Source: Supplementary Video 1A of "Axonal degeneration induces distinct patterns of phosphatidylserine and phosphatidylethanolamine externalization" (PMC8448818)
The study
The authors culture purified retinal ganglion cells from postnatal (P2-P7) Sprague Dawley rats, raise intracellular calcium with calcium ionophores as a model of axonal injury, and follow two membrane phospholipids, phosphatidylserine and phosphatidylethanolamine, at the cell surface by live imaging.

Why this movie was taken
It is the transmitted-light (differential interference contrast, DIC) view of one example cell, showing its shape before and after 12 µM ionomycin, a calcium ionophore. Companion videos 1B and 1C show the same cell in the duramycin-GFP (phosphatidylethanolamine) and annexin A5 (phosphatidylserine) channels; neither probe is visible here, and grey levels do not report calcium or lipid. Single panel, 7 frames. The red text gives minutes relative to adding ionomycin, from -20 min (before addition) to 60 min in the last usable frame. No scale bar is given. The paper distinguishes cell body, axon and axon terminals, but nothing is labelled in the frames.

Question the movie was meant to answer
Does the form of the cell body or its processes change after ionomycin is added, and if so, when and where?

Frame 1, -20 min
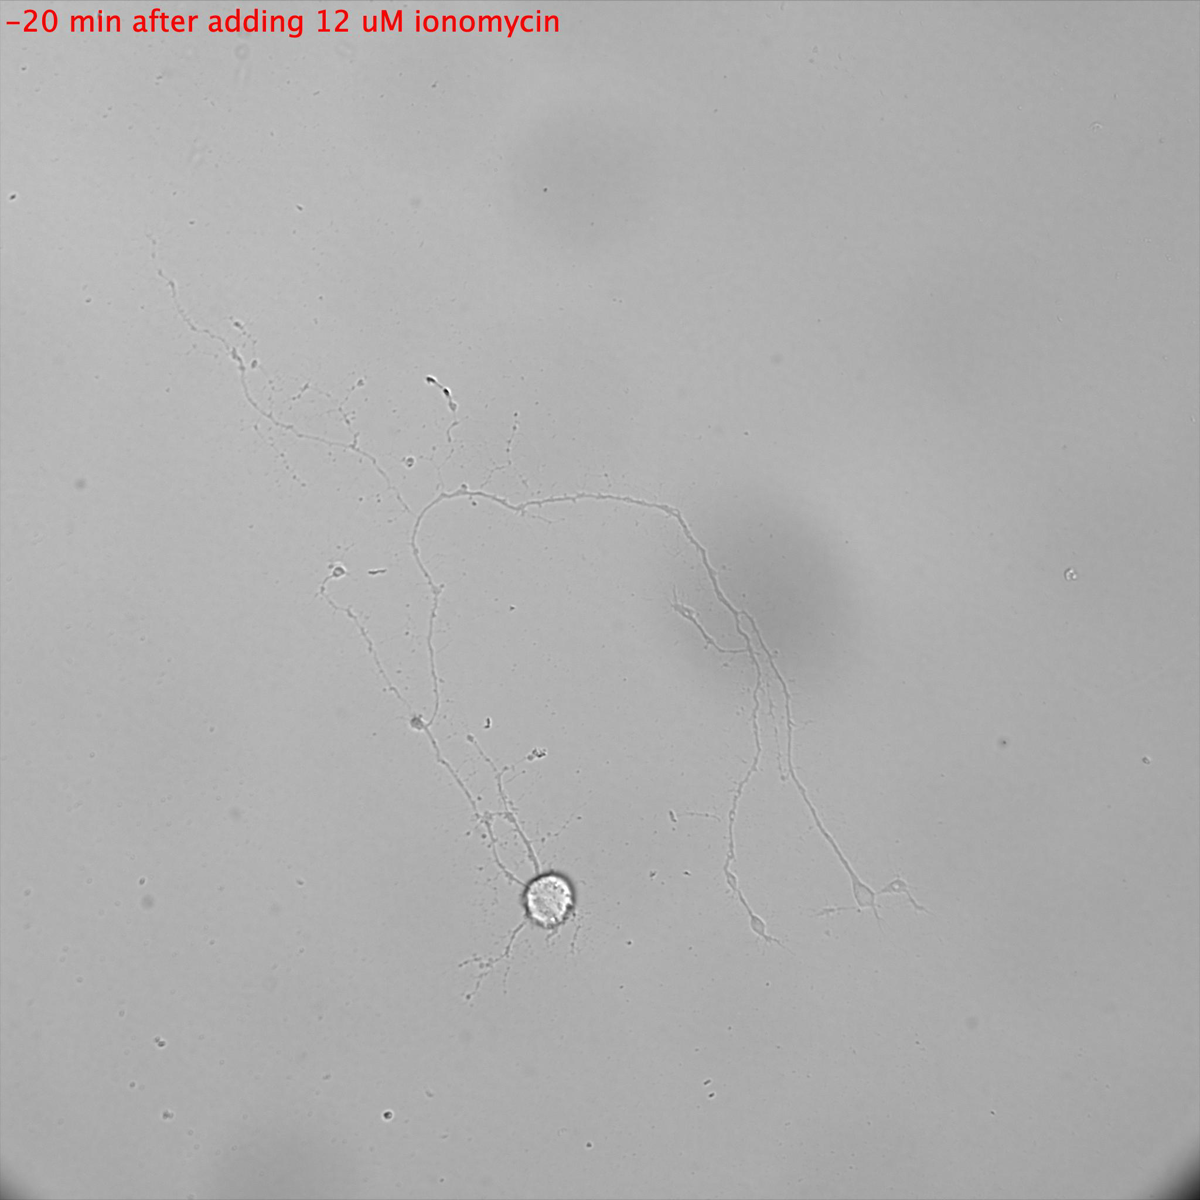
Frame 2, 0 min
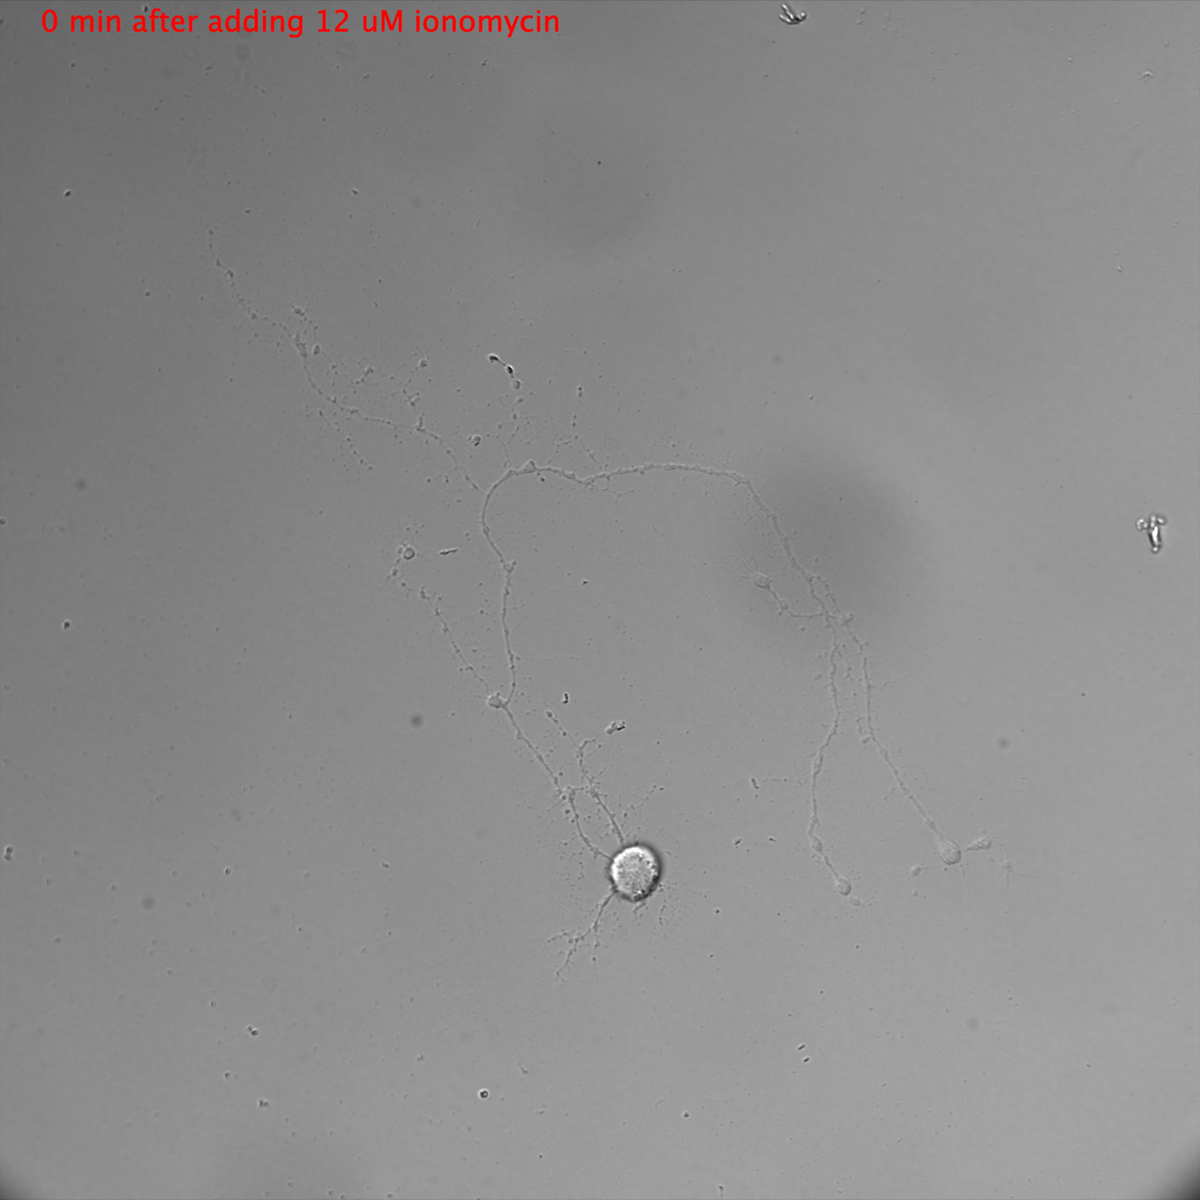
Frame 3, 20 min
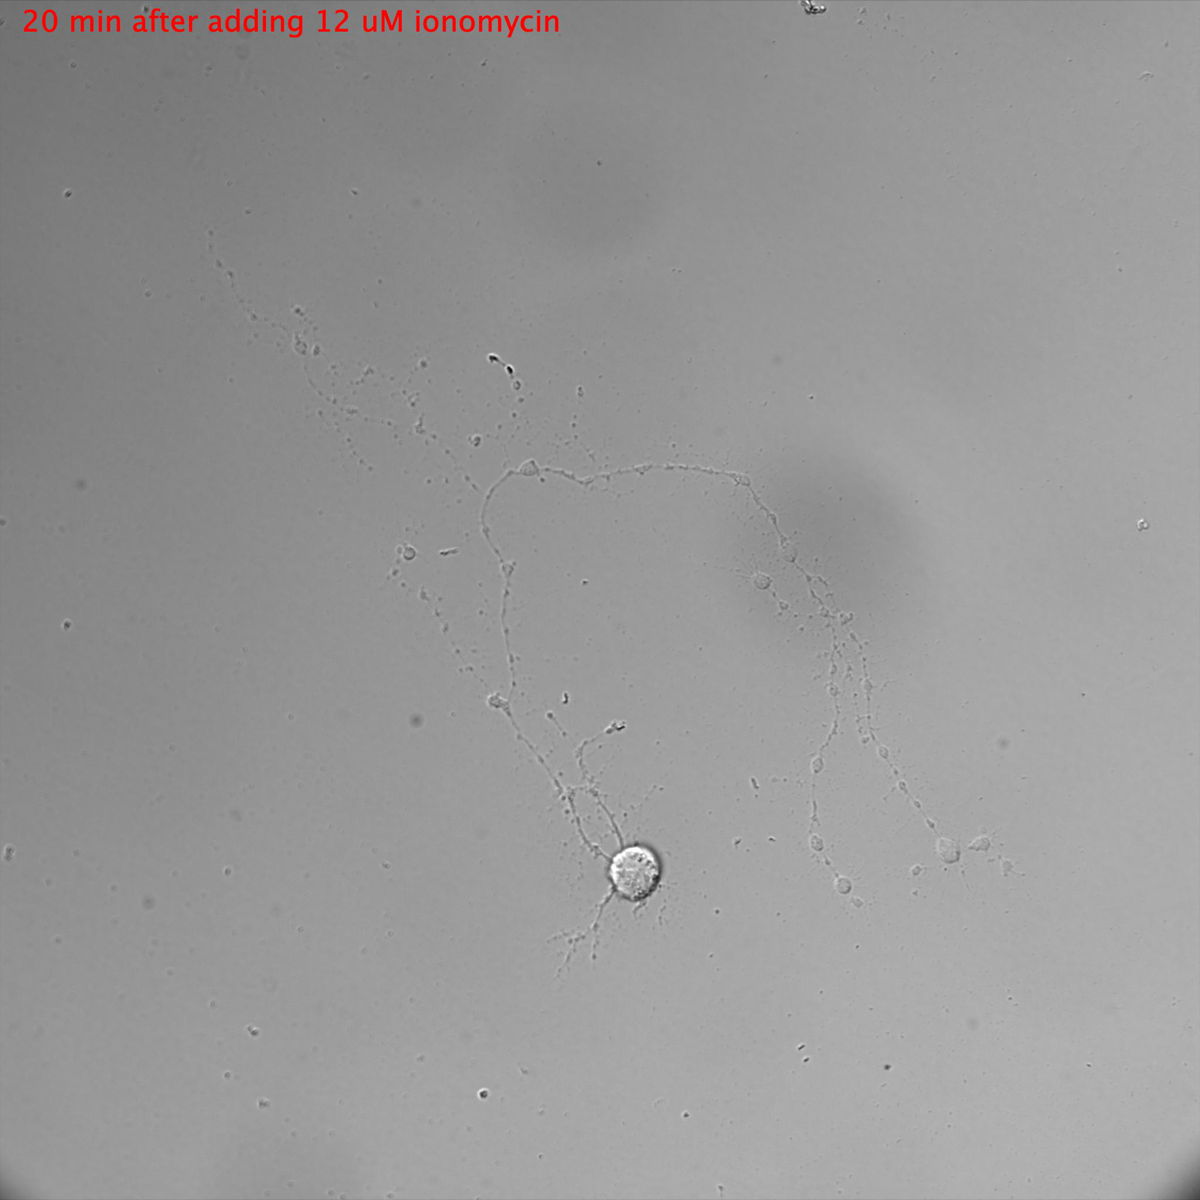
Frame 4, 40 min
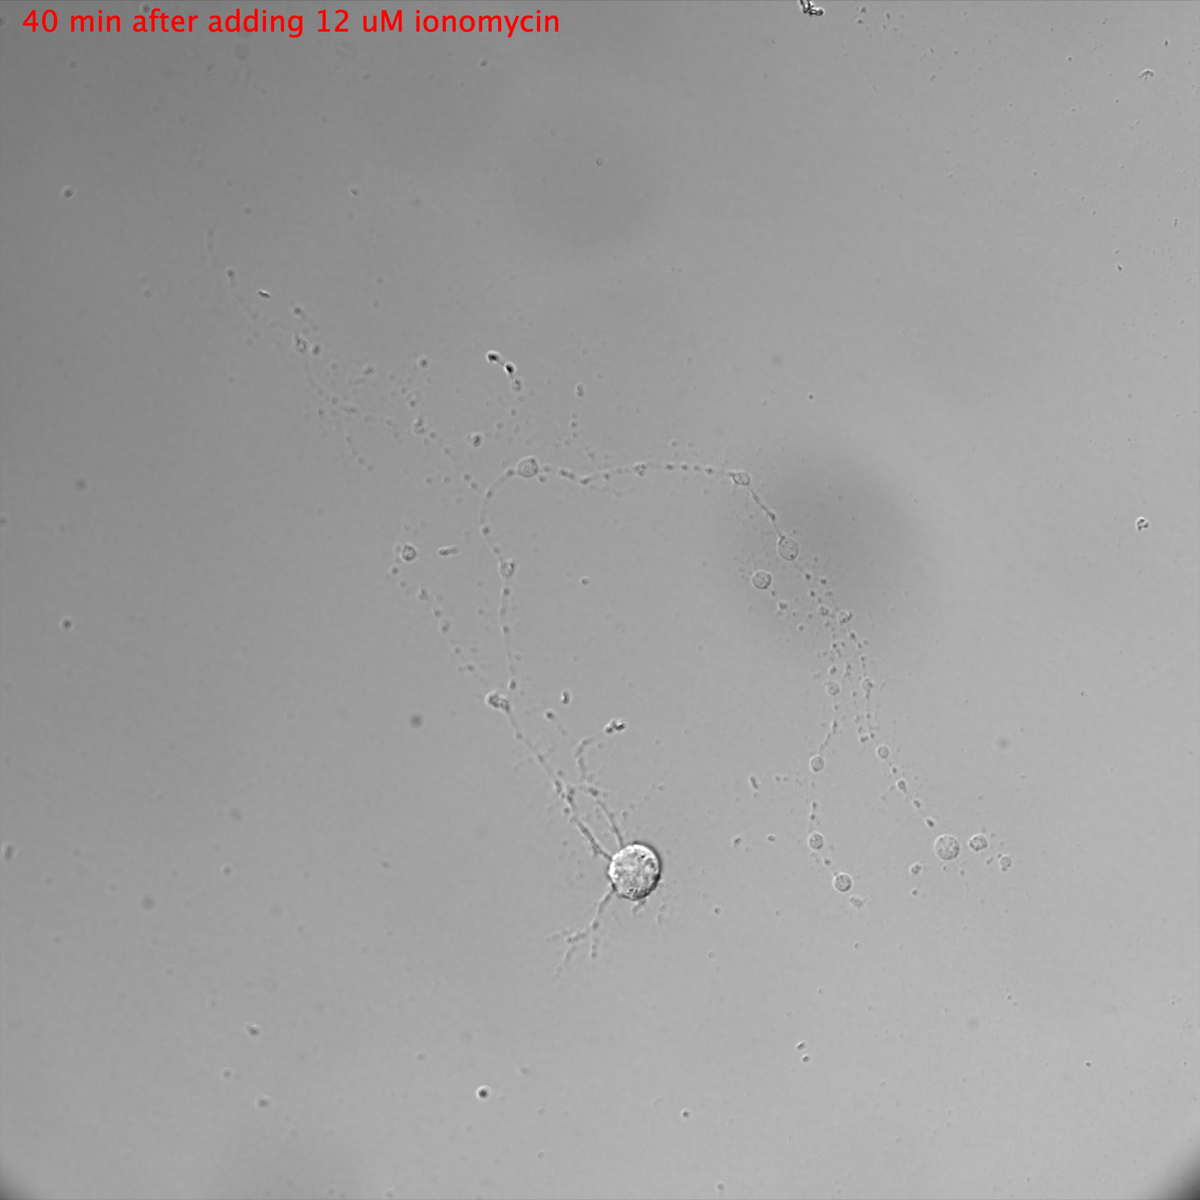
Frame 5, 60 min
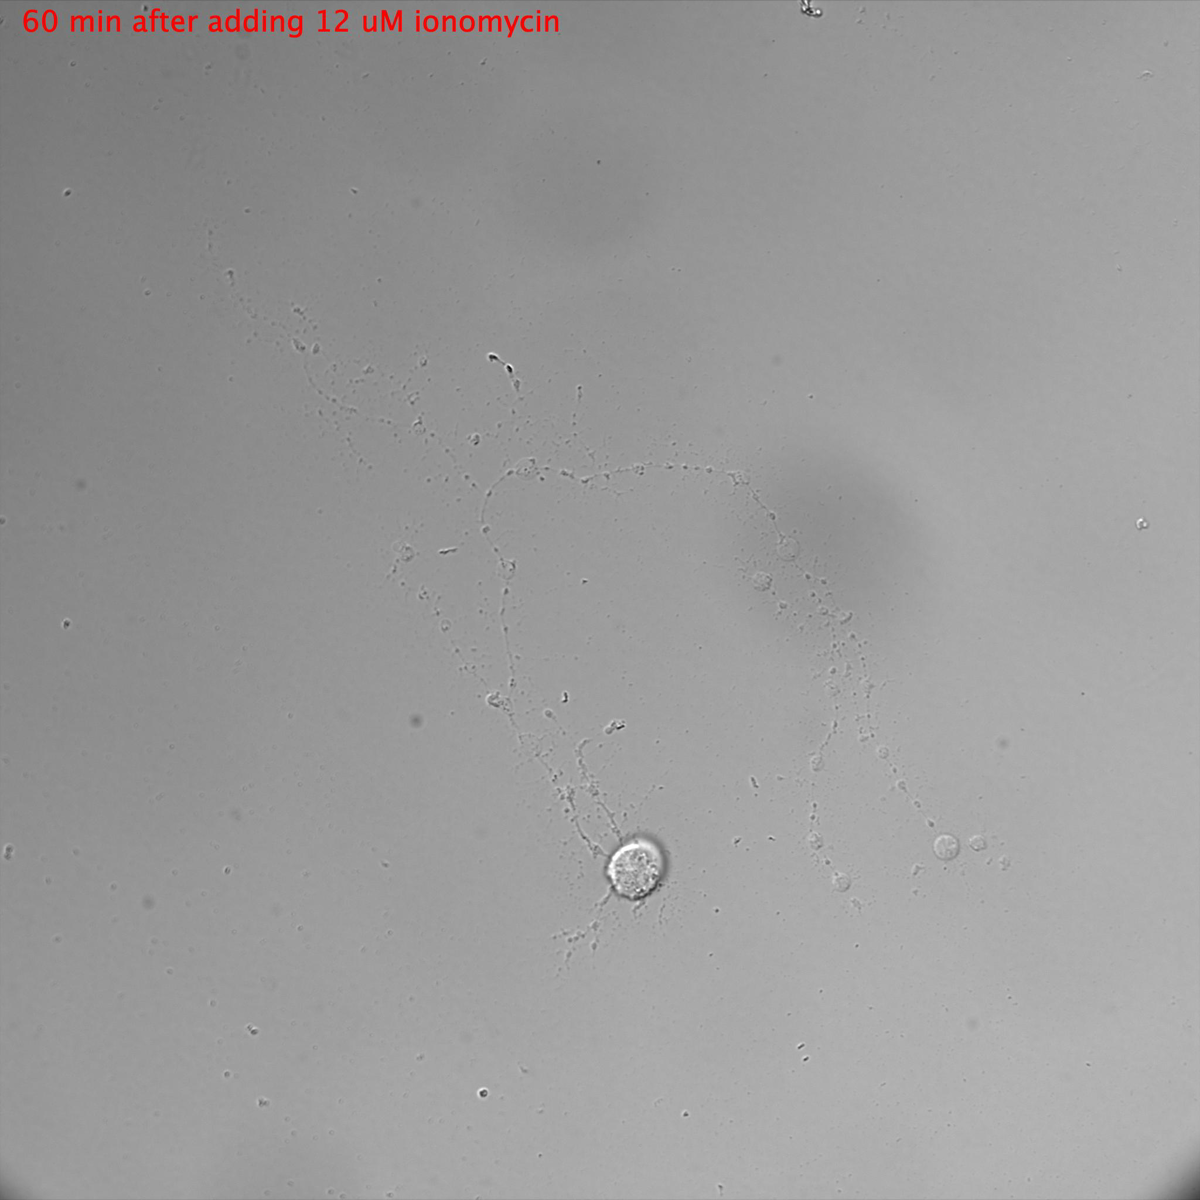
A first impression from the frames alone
Beading advances from endings toward the soma although the drug presumably bathes the whole cell. Seen: endings change by 0 min, distal branches bead by 20 min, the fork-to-bend stretch becomes a row of beads by 40 min, and the segment nearest the soma and the soma edge change by 60 min. Inference: a bath-applied ionophore should enter everywhere, so the order suggests graded vulnerability (surface-to-volume ratio, calcium buffering, pumps, cytoskeletal reserve) or a spreading signal. The frames cannot separate these.

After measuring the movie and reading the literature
Axon endings swell first; beads show no clear wave
In the one nerve cell filmed, a calcium-raising drug made the axon endings swell first, but the beads that followed appeared along most of the axon within about 20-40 minutes, with at most a weak tendency for far parts to bead before near ones rather than a clear wave toward the cell body.

The tests that would settle the cause, calcium imaging, local drug application, calibre measurement and other cells, cannot be run here. Everything below is one cell.

The reader saw beading move from axon endings toward the soma after bath ionomycin. I straightened the axon after removing a stage jump and rotation between the first two frames.

Part of this holds. Three of three examined endings rounded by 0 min, the distal axon was then the most uneven, and a few large balloons appear roughly distal to proximal. The soma enlarges, beginning with small changes at 0-20 min.

A clear wave was not found. By 20 min beads are present in both proximal and distal axon, and the middle is last. Onset is unrelated to distance in the first analysis (rho -0.18 to +0.05, nine settings). Five of six segments already resemble their later bead pattern at 20 min; the exception lies 100-250 px from the soma. Some evidence goes the other way: with the first 100 px included and weakly changing bins dropped, rho is negative in all six settings (-0.14 to -0.50), and two of three testable side processes lean distal-first. Pooled side branches are not significant (p 0.11-0.82), and the main-axon trend is not separable from circular shifts (6 of 21). A weak endings-first gradient remains possible.

The companion annexin movie shows the method can detect order. On the main shaft, annexin doubles earlier near the soma and later distally (22 bins, rho 0.92; 0.76 and 0.64 by other criteria). This is not a whole-cell rule: endings gain annexin by 20 min, branch A has no order and the upper-left branch is reversed. It trails beading in 20 of 20 bins. Duramycin shows no order. The cause, regulated exposure or membrane failure, is untested.

The best-supported reading is early rounding of endings plus broad local beading within about 40 min. That calcium is raised everywhere is inference. Graded vulnerability is not excluded; a travelling signal is not needed.

The source reports swelling, beading and blebs, and finds terminal blebs later than branchpoint blebs in 5 cells, against a general endings-first rule. I viewed Figs 1-3 and read all the Supplementary Methods; none plots onset against distance. Calcium-rich spheroids and annexin labelling after calcium entry are known. What is new is only the path-distance measurement in this cell. Repeating it in the authors' other ionophore-treated cells is the next test.

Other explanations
1. Graded vulnerability (endings, thin processes). For: 3 of 3 endings early; weak negative rho; two side processes lean distal-first. Against: onset does not follow a pre-drug DIC thickness proxy (rho -0.05), which is crude. About 0.25; not excluded.
2. Ending-to-soma travelling signal. For: balloon order by eye. Against: middle axon beads after proximal axon; no significant distance order. About 0.07.
3. Focus, stage-shift or visual-salience artefact making near-soma beads look late. For: jump and rotation, pale distal axon at 0 min, soft frame 4, pre-existing unevenness. Against: stable bead sites; terminals truly round up. About 0.5 as a contributor to the impression of a wave (overlaps the others).
4. Uneven drug arrival by mixing. Untested for beading; about 0.05.

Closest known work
Nearest opened: PMC8448818 (source, opened in full). Same cell type, drug and movie; reports beading, blebs and bleb timing by site. Left as new: bead and annexin onset against path distance in this one cell.
PMC5394899 (Almasieh 2017; tried, not in the open collection): by the source's description, a PS wave both ways from an axotomy site; focal injury rather than bath ionophore.
PMC7508847 (opened, passages): calcium-rich spheroids after injury that later rupture; no path order in the passages read.
PMC8612704 (opened, passages): calcium rise precedes annexin-V by about 0.5 h after axotomy; no along-axon order in passages read.
PMC6214901 (opened, passages): PS exposure restricted to locally treated distal axon; different treatment.
PMC3373918 (opened, abstract): spheroid sites match focal calcium rises in H2O2-treated cortical axons.
PMC5015069 (search snippet only): retrograde spread of local axonal insults in microfluidics.

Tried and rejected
Translation-only registration (residual about 13 px). Automatic bleb radius (failed). Thickness as predictor of bead onset: no relation. Global gain as cause of the annexin order: normalised annexin proximal/middle/distal 3.0/0.75/0.84 at 40 min, 3.9/1.1/0.7 at 60. Straight-line distance: partial rho 0.12 given path. Annexin threshold 2.5x weakens rho to 0.68, a fixed grey step to 0.64. My first version called the annexin rise a general soma-to-ending order; endings and branches A and D_ul contradict that and the claim is narrowed. Side-process distal-first beading: not significant pooled (p 0.11-0.82). Ten searches of open titles and abstracts found no bead-onset-versus-distance plot under bath ionophore.

